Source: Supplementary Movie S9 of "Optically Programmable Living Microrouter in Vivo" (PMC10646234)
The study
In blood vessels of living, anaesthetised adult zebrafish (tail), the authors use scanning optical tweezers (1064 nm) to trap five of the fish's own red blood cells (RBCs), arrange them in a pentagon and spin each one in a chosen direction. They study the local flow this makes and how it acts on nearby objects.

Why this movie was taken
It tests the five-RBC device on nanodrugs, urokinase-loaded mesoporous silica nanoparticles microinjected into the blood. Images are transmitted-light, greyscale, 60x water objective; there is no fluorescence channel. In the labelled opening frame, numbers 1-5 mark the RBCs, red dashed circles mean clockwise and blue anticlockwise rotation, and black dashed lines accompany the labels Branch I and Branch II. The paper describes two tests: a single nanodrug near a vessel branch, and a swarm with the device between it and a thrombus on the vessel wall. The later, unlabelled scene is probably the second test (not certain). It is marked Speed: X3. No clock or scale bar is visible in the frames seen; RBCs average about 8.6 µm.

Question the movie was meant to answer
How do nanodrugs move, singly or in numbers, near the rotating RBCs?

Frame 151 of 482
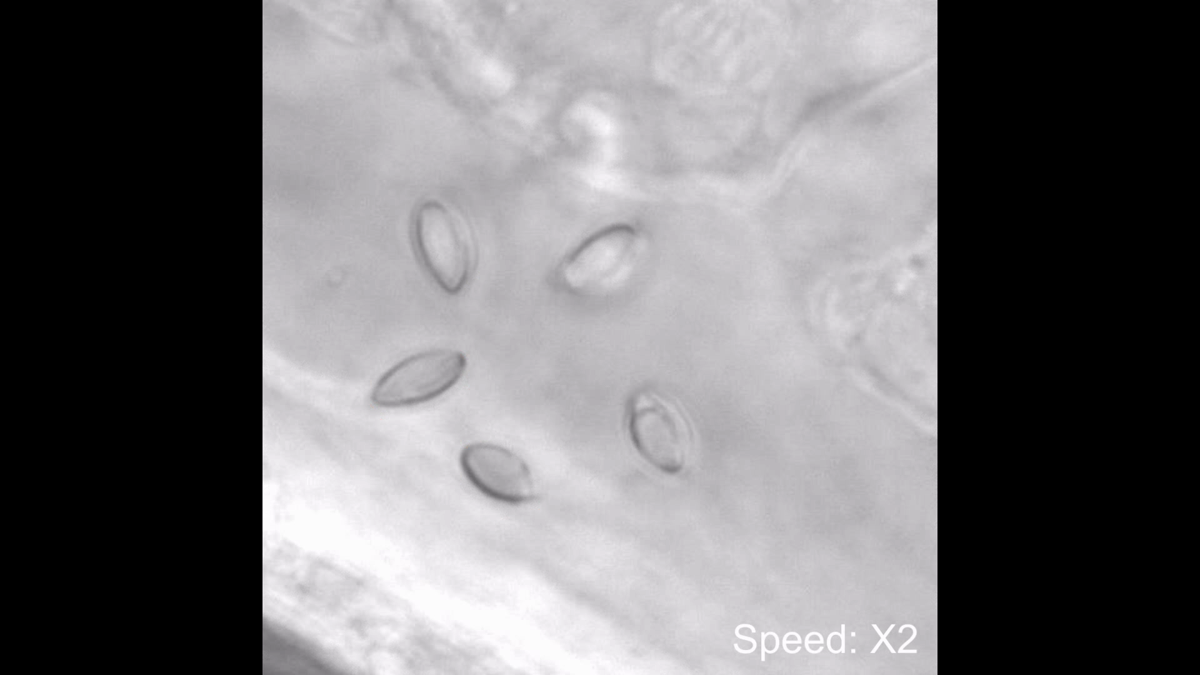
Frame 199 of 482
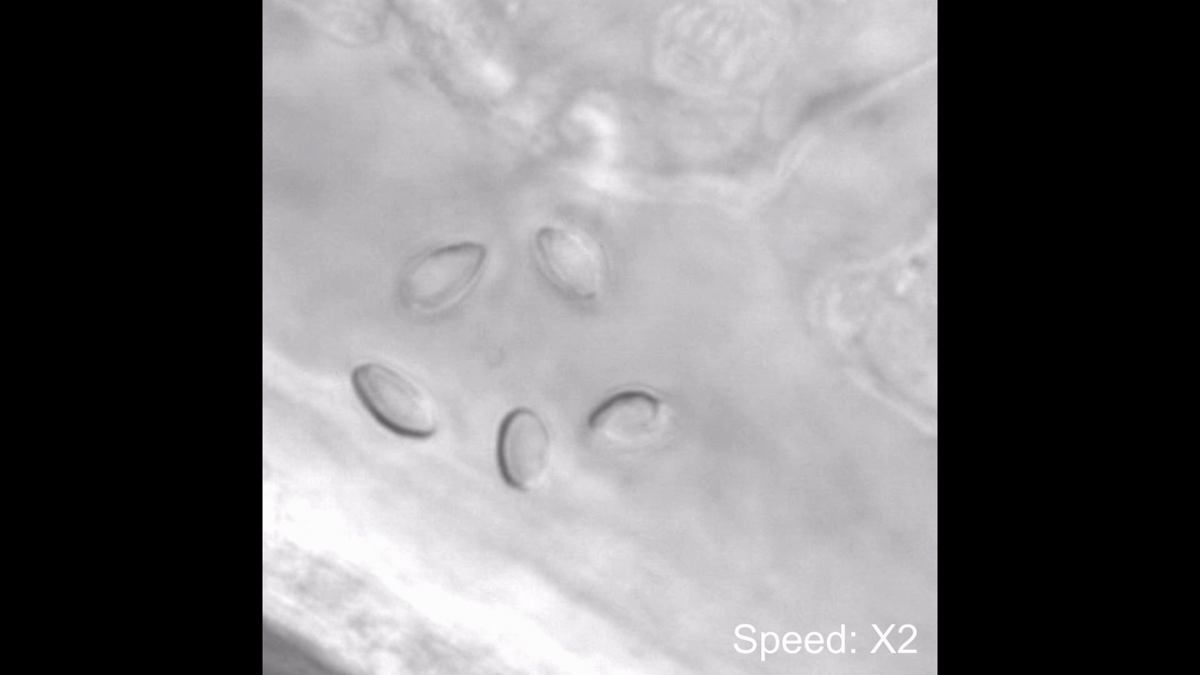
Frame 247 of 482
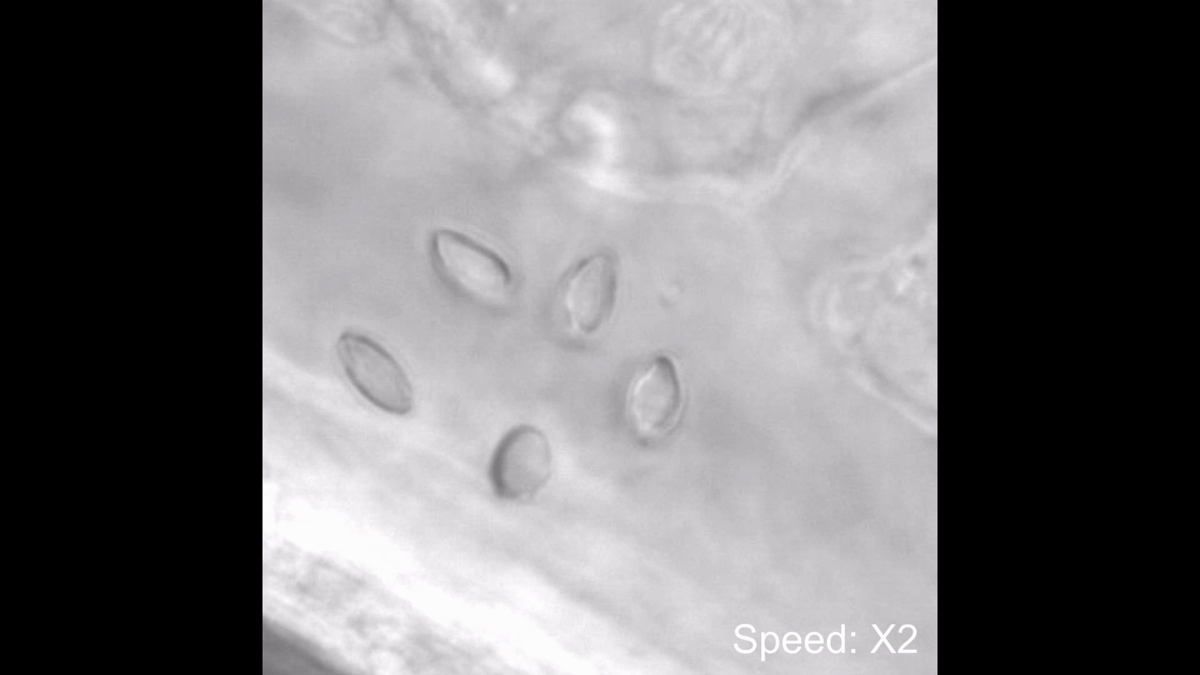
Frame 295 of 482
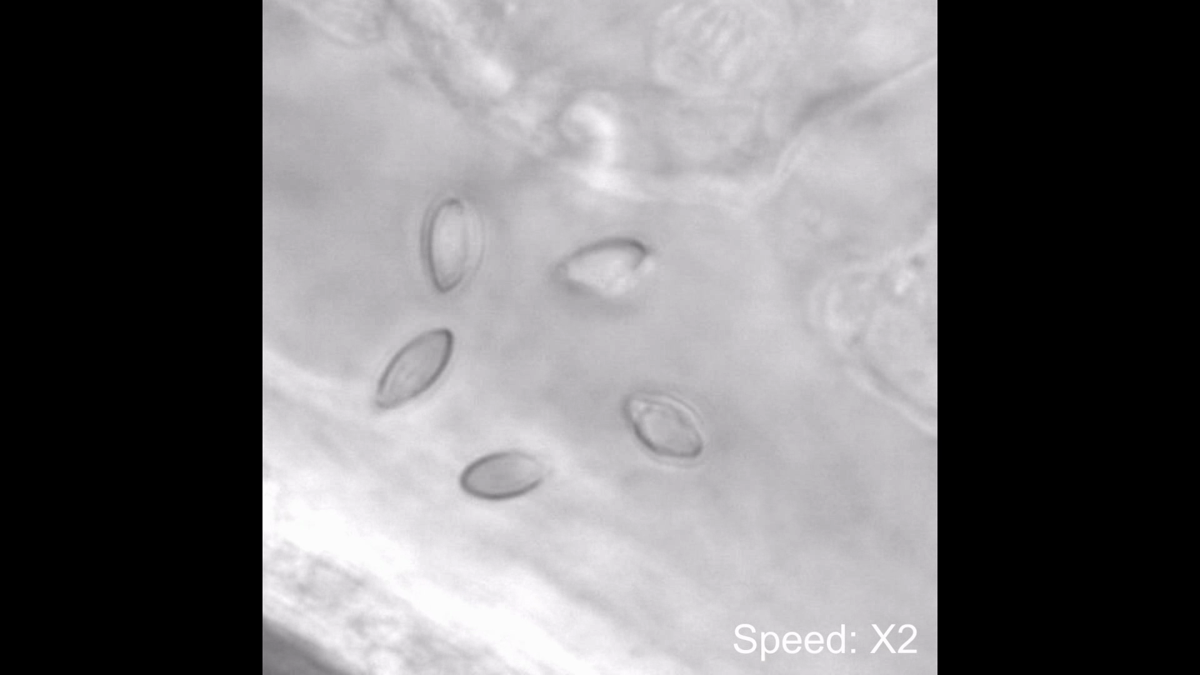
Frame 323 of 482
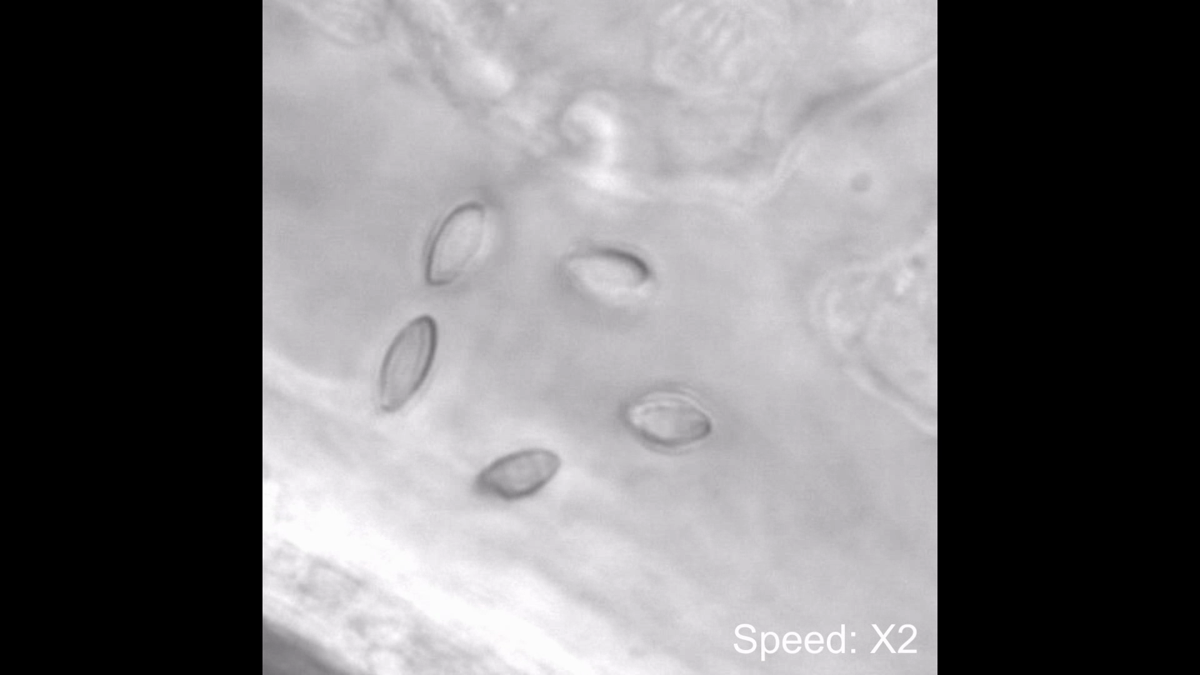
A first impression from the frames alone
The pentagon breathes: the exit gap narrows and widens every turn, opposite to the 2-3 gap. The cell centres trace loops with different phases, so spacings change with each turn. By eye, the centre distance between RBCs 5 and 4 falls by roughly a third from 166 to 188 and is restored by 209, while the 2-3 distance rises and falls in the opposite sense. The 1-2 entry spacing stays nearly constant. The notes mention the loops but not this gating. Rotating walls alone would give steady pumping; gaps opening in sequence could add a peristaltic component and explain the particle's once-per-turn steps and zigzag. That pumping role is inference.

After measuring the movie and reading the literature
Gaps between spinning trapped blood cells pulse rhythmically
In one experiment, all five gaps between laser-spun red blood cells opened and closed once per turn, as expected if each cell swings round off-centre, but this movie does not show that the pulsing helps move the drug particle.

What is missing comes first. The test that would decide the pumping idea, shifting trap phases while keeping rotation directions fixed, is not in these movies. The pumping role is therefore untested, and the weaker tests I could run went mostly against it.

Five of the fish's red blood cells are held by laser in a pentagon and each is made to spin. The first reader saw the spaces between them open and close, with the exit space (4-5) opposite in phase to the 2-3 space.

The pulsing is real in this device. Tracking all five cells through frames 151-323 shows 5 of 5 gaps changing with one period of 14.5 frames for about twelve cycles. The 4-5 centre distance runs from 115 to 199 px and the 2-3 distance from 109 to 192 px, with r = -0.90. The pentagon's area varies by about 13% either way. Two details need correcting. Frames 166, 188 and 209 span three turns, not one. The 1-2 entrance is steadiest by centre distance, but its clear space swings from 30 to 106 px.

The likely cause is simple, though inferred. Each cell is pinned by a fixed trap and dragged round by a circling one, and Figure 2a draws it turning off-centre. Its centre therefore loops. Separate loops fitted to each cell reproduce the gaps with R2 of 0.78 to 0.95.

Periodic gaps also occur in Movie S7 (5 of 5) and the second scene of S9 (4 of 5), but the 4-5 against 2-3 opposition occurs in neither (r = +0.36 and +0.13). S7 has other opposed pairs. Three further movies could not be tracked. Those scenes use other rotation directions, so they do not test transport cleanly.

For pumping there is one particle and one exit. It stays near the 4-5 line while that gap is narrow and crosses as it reopens, in poorly tracked frames. Its horizontal velocity steps once per turn (R2 0.39-0.49), and inside the device it correlates with the 3-4 and 1-2 gaps (about +0.6 and -0.6), as anything with that period could. Against this, the exit gap hardly tracks speed (r 0.25 or less), the sign flips after exit, and gap models reach only 0.03 on held-out turns. The exit gap is usually over twice the particle's width. My flow models did no better: a time-shift control beat them. Unsteady flow from long, turning, orbiting cells remains the likeliest cause of the steps, unproved.

The paper shows off-centre rotation and draws the staircase path (Figs. 2, 5d). What is new is only the measured gap timing in one device.

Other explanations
1. Peristaltic or gating pump. The deciding test (shift trap phase, keep directions) cannot be run. For: the area changes; in the 1 exit passage by the 1 particle, it stays near the moving 4-5 line in frames 229-235 while that gap is narrow (edge about 54 px) and crosses around 237-239 as it reopens to about 119 px, though tracking is poor in 231-235 and the line itself moves; inside the device horizontal velocity correlates with the 3-4 gap (+0.52 to +0.61) and the 1-2 gap (-0.45 to -0.60), which any signal of the same period and phase would give. Against: speed with the 4-5 gap is r 0.07-0.25 and horizontal velocity -0.23 to +0.04; after exit the sign flips, -0.41 in frames 240-280 and +0.45 in 280-323; gap regressors reach only CV R2 0.03 on held-out turns, although they fit 0.20-0.38 in sample; the 4-5 clear gap is rarely under 49 px (5th percentile) against a particle about 20 px wide by eye. The 2-3 gap does close almost fully in a few frames, but the particle does not leave there. Likelihood of a material contribution: 10%.
2. Entrainment by orbiting cells without gating. For: the orbit-flow term alone has the best held-out R2, 0.13-0.19. Against: shifting cell tracks by 8-9 frames, with reversed sign, fits better (0.36-0.38 against 0.16-0.21), so the model is not validated. It overlaps with the unsteady advection above.
3. Tracking, drift or splice artefact: overlays, about 12 regular cycles and no repeated frames argue against it. Under 3%.
4. Mutual hydrodynamic coupling of cells changes the gaps: not tested, because the loops were fitted to the observed motion. 7%.

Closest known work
Nearest opened: PMC10646234 (source). Same cells, off-centre rotation and staircase path. Left as new: only the measured gap timing in one device.
PMC6418258 (opened by keyword passages): light-driven micro-rotors move a target by sculpted flow; synthetic rotors under closed-loop control; gap pulsing not seen in the passages read. Its reference list names optically driven pumps (Leach 2006; Ladavac and Grier 2004), not opened.
PMC7375249 (keyword passages only): trapped and rotated RBCs in vivo as a flow switch; the one passage returned says nothing about gap timing.
PMC10336088 (abstract in search only): hydrodynamic coupling of free optically driven rotors, not tethered cells.
Two searches for trapped-colloid peristaltic pumps returned none; such pumps by Terray and colleagues are a recalled lead, not checked.

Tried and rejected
Gradient-threshold segmentation gave broken outlines; replaced by ellipse matching. Two particle trackers drifted or lagged; the third is good in most frames but poor around 191, 222 and 231-235, and its error may weaken the particle correlations. Regression of particle velocity on steady rotation, moving rotation, orbit flow and gaps: best held-out R2 0.19; steady rotation alone had negative held-out R2 (-0.09 and -0.89); a time-shift control beat the unshifted fit, so no flow model is claimed. Distance per turn was uneven, and the once-per-turn part persisted weakly after exit (R2 0.17-0.25 in horizontal velocity). S2 was first seeded at the wrong frame; the rerun of S2, and S4 and S6, lost or swapped cells and were discarded.

